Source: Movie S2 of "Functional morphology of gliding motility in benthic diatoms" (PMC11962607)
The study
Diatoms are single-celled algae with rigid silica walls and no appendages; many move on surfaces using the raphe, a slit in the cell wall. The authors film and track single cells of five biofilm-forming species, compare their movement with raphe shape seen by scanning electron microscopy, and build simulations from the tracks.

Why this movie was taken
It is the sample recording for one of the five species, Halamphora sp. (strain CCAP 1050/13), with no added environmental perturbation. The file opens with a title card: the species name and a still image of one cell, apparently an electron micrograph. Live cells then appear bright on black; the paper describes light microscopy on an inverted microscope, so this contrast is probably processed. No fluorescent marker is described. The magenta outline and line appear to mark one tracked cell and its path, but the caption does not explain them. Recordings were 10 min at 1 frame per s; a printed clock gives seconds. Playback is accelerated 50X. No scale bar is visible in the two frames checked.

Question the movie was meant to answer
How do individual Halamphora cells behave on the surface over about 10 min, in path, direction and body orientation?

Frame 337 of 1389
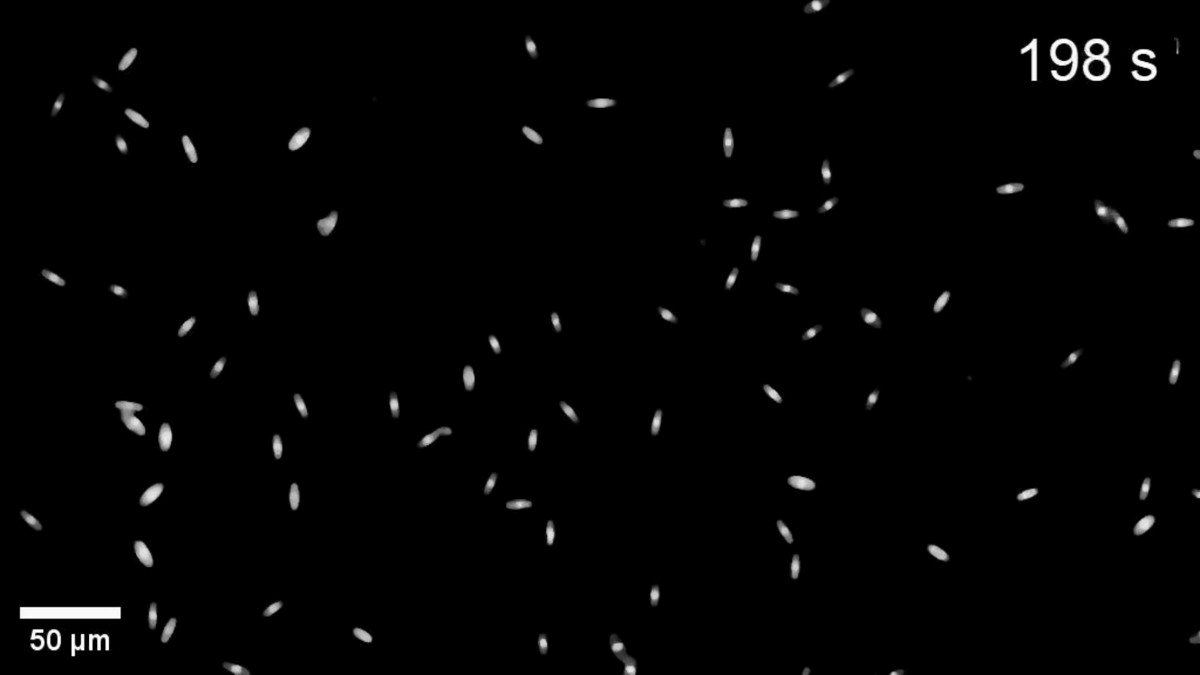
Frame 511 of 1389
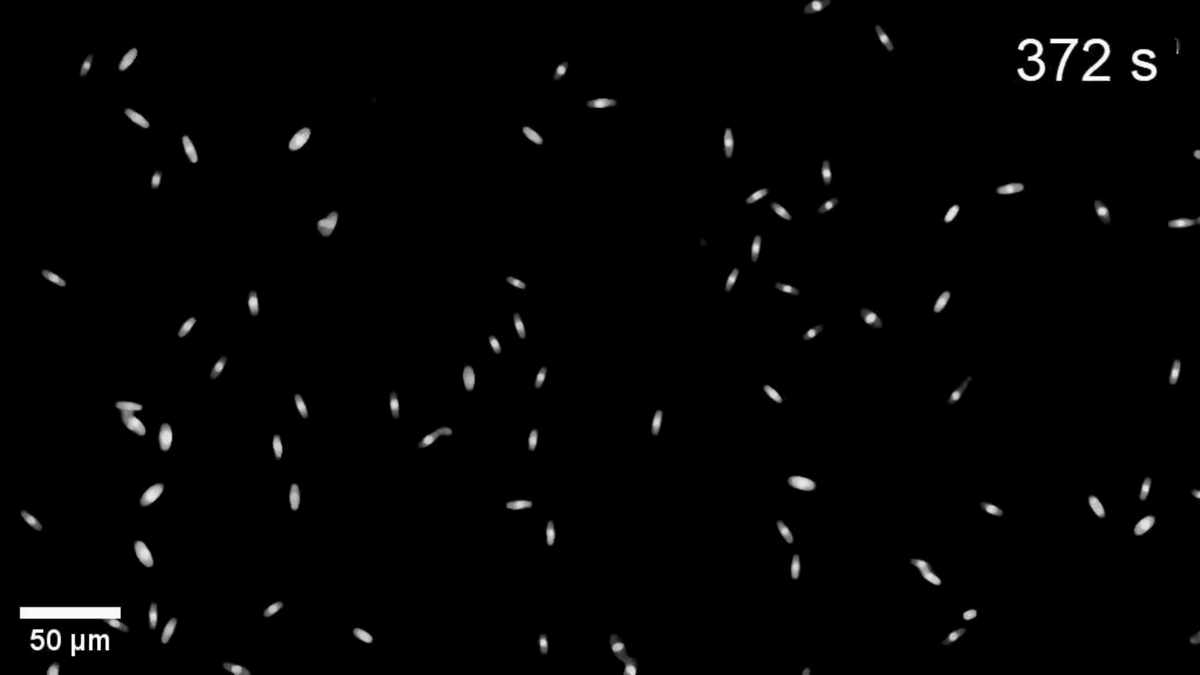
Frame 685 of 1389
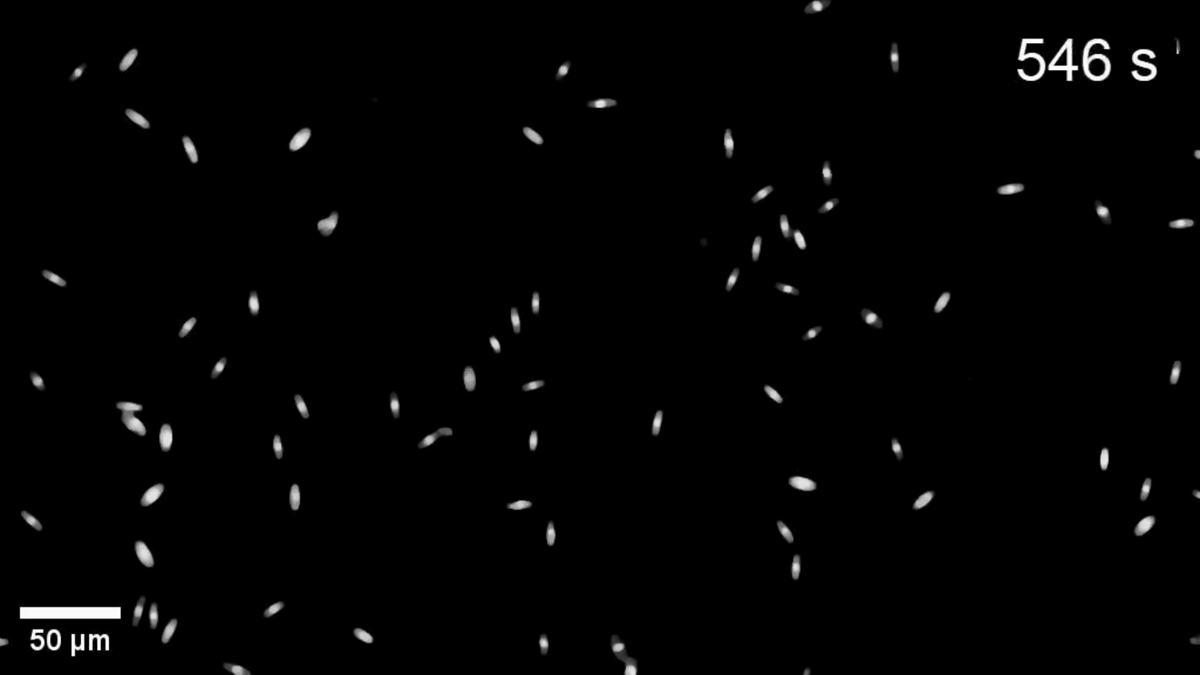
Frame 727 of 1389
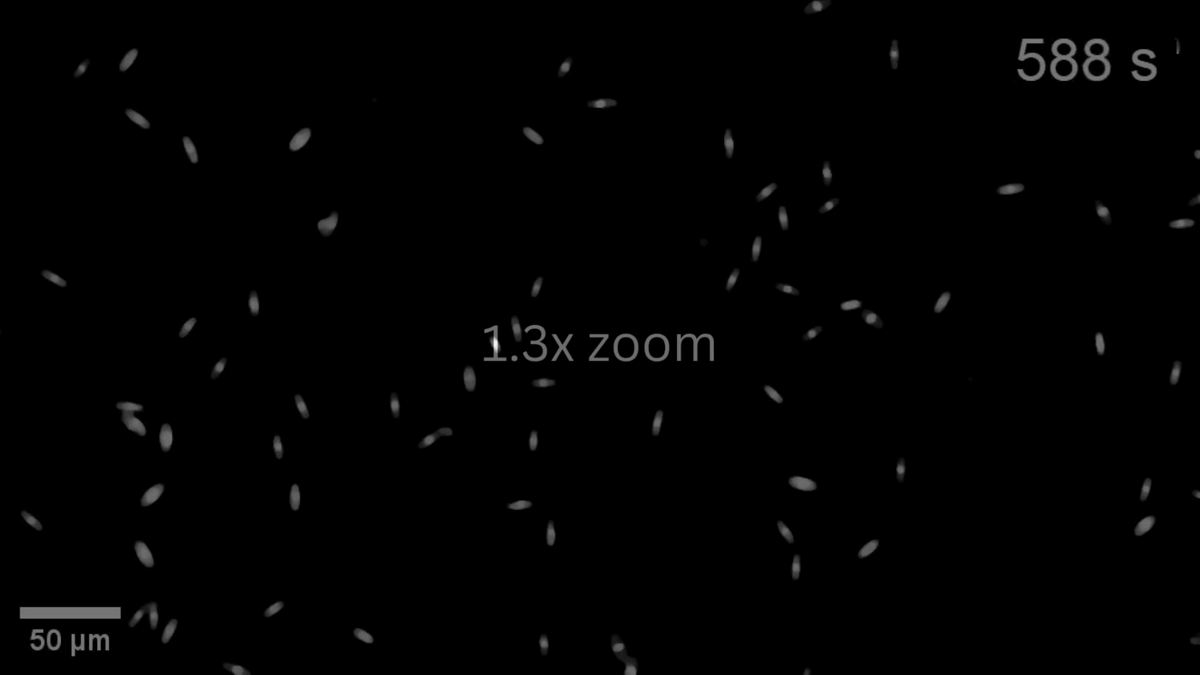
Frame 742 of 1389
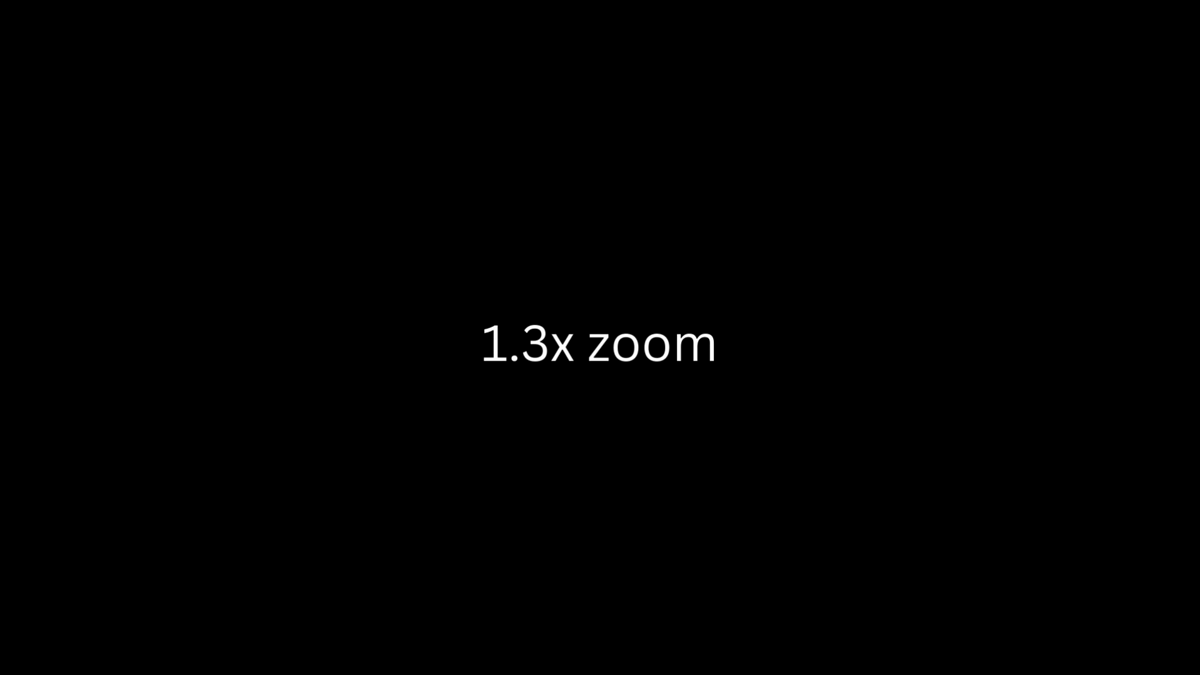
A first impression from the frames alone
Reversal swings share one handedness across different cells. Seen, from the earlier notes: all 15 reversals that could be followed, in nine cells, swing the axis clockwise in this view by about 20–65° within half a minute on either side, while steady runs bend either way. Geometry makes this notable. An idealised amphoroid cell lying ventral side down with both raphes equivalent has no handedness in projection. Contact by one raphe alone should still make the turning sense depend on which valve grips and which way the cell moves. One sense regardless of cell, direction or prior curvature therefore points to a chiral element that is always present: offset or bent raphe endings, a fixed difference between the valves, or chirality in the actin–mucilage system. This symmetry argument is inference. The 15 events are not independent, since two small cells turn clockwise for most of the recording.

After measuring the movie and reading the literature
Gliding diatoms swing one way at reversals
In one recording, 12 of about 13 of these small diatoms that stopped and backed up swung clockwise in the image, whichever end led, although between reversals cells bend either way.

Halamphora cells glide along their long axis, stop, and back off with the other pole leading. The first reader claimed the body always swings clockwise around these reversals. Two decisive checks cannot be run here: another Halamphora recording, and whether the image is mirrored. One printed Halamphora track (Fig. 4B) turns counterclockwise as shown; if its plot is not flipped, it is a counterexample.

Within this movie the observation stands. I re-tracked all cells and scored reversals by rule. Of 29 clean reversals, 25 swing clockwise, none counterclockwise, and four barely move. That is 12 of about 13 cells. With only large reversals it is 20 of 20; with a looser rule one counterclockwise event appears among 31. Two other apparent exceptions were swaps between crossing cells.

The controls are informative but not all favourable. Forty-one stuck cells do not rotate. Away from reversals the same movie leans the other way: 29 counterclockwise windows against 13 clockwise. The swing is alike for both directions of travel, and mostly made after the reversal while the cell glides away. Compared with its own steady windows, the reversal swing is more clockwise in 7 of 9 testable cells; tracks 57 and 83 fail. Three slow cells turn clockwise for most of the recording; without them 9 of 10 cells remain clockwise. The same code gives mixed senses in Seminavis, Pleurosigma and Nitzschia and almost no swing in Cylindrotheca.

The cause is untested. A cell following one fixed curved raphe, or pushed by one offset raphe, should reverse its rotation when its velocity reverses. It does not. This suggests an S-like, two-fold rotational element in grip or drive around reversals, for example how raphe branches re-engage. The movie does not show which raphes touch the glass, and published SEM shows nearly straight raphes. An always-present chiral element, as first proposed, is too broad. Swirling flow in this one well is the main rival.

The paper describes reversals followed by reorientations and plots one (Fig. 3E, apparently this movie's tracked cell), but I found no shared sense reported. It folds both signs of rotation together, so SI Figs 8-10 are symmetric and cannot reveal it. The nearest literature, on Craspedostauros, links reversals with contact switching and calls a continuing same-sense turn rare. What is new is the shared sense across cells.

Deciding test: sign the swings in the authors' 605 Halamphora tracks, well by well. Balanced signs elsewhere would sink the claim.

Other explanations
1. Swirling flow or shear in the well turning loosely held cells. For: one recording, one sense, and three slow cells rotate clockwise by -190 to -330° over 8-10 min. Against: long gliders unbiased, stuck cells do not turn, most turning occurs while gliding away. About 12%; only another well can exclude it.
2. Chance with few cells. 12 of 12 non-zero cells, p about 0.0005; hypothesis came from the same movie, but added events and thresholds did not break it. About 3%.
3. Tracking or drift artefact. Against: stuck-cell control, swaps seen by eye, both signs found in other movies. About 2%.
4. Light or chemical gradient steering. Predicts a common heading, not a common rotation; headings differ widely (a check plots). About 5%.
5. Fixed steering by one curved raphe, one option given for Craspedostauros. Predicts that rotation changes sign at reversal; mean is clockwise on both sides. About 5%.
6. A handed frustule peculiarity of this clonal culture. Compatible with the leading explanation and not separable here.

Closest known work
Nearest: PMC13056149 (opened, passages read). Craspedostauros australis changes path curvature by switching between one- and two-raphe-branch contact, and switches to two-branch contact often come with reversals. It says orientation of curvature is mostly conserved on reversal, and calls a track continuing counterclockwise after reversal 'rare'. Same: reversal, contact switching and turning are linked. Differs: reversals excluded from its curvature analysis; no shared sense across cells in the passages read. Left as new: one rotation sense at reversals in 12 of about 13 cells of one Halamphora recording.
PMC12956854 (opened): cyanobacterial filaments turn right on dry surfaces, with either end leading. Same: polarity-independent handed turning. Differs: flexible filament that rotates about its long axis.
PMC11420354 (opened, passages read): reversal coincides with myosin reversal; antiparallel or bidirectional raphe actin discussed; no turning bias found.
Older diatom-motion papers outside the open collection could not be searched.

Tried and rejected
Camera or stage rotation (41 stuck cells flat). Apparent counterclockwise reversals at frames 418 and 517 (identity swaps). General clockwise bias of all motion (null windows lean the other way). Dependence on travel polarity (none). Threshold choice and the three always-turning cells as the sole cause. A common effect of the code or assay (other species mixed). Matching Fig. 4B and SI Fig. 6 tracks to movies to settle plot orientation: failed; the best Halamphora correlation, 0.97 in magnitude, was at half the amplitude and is discounted.

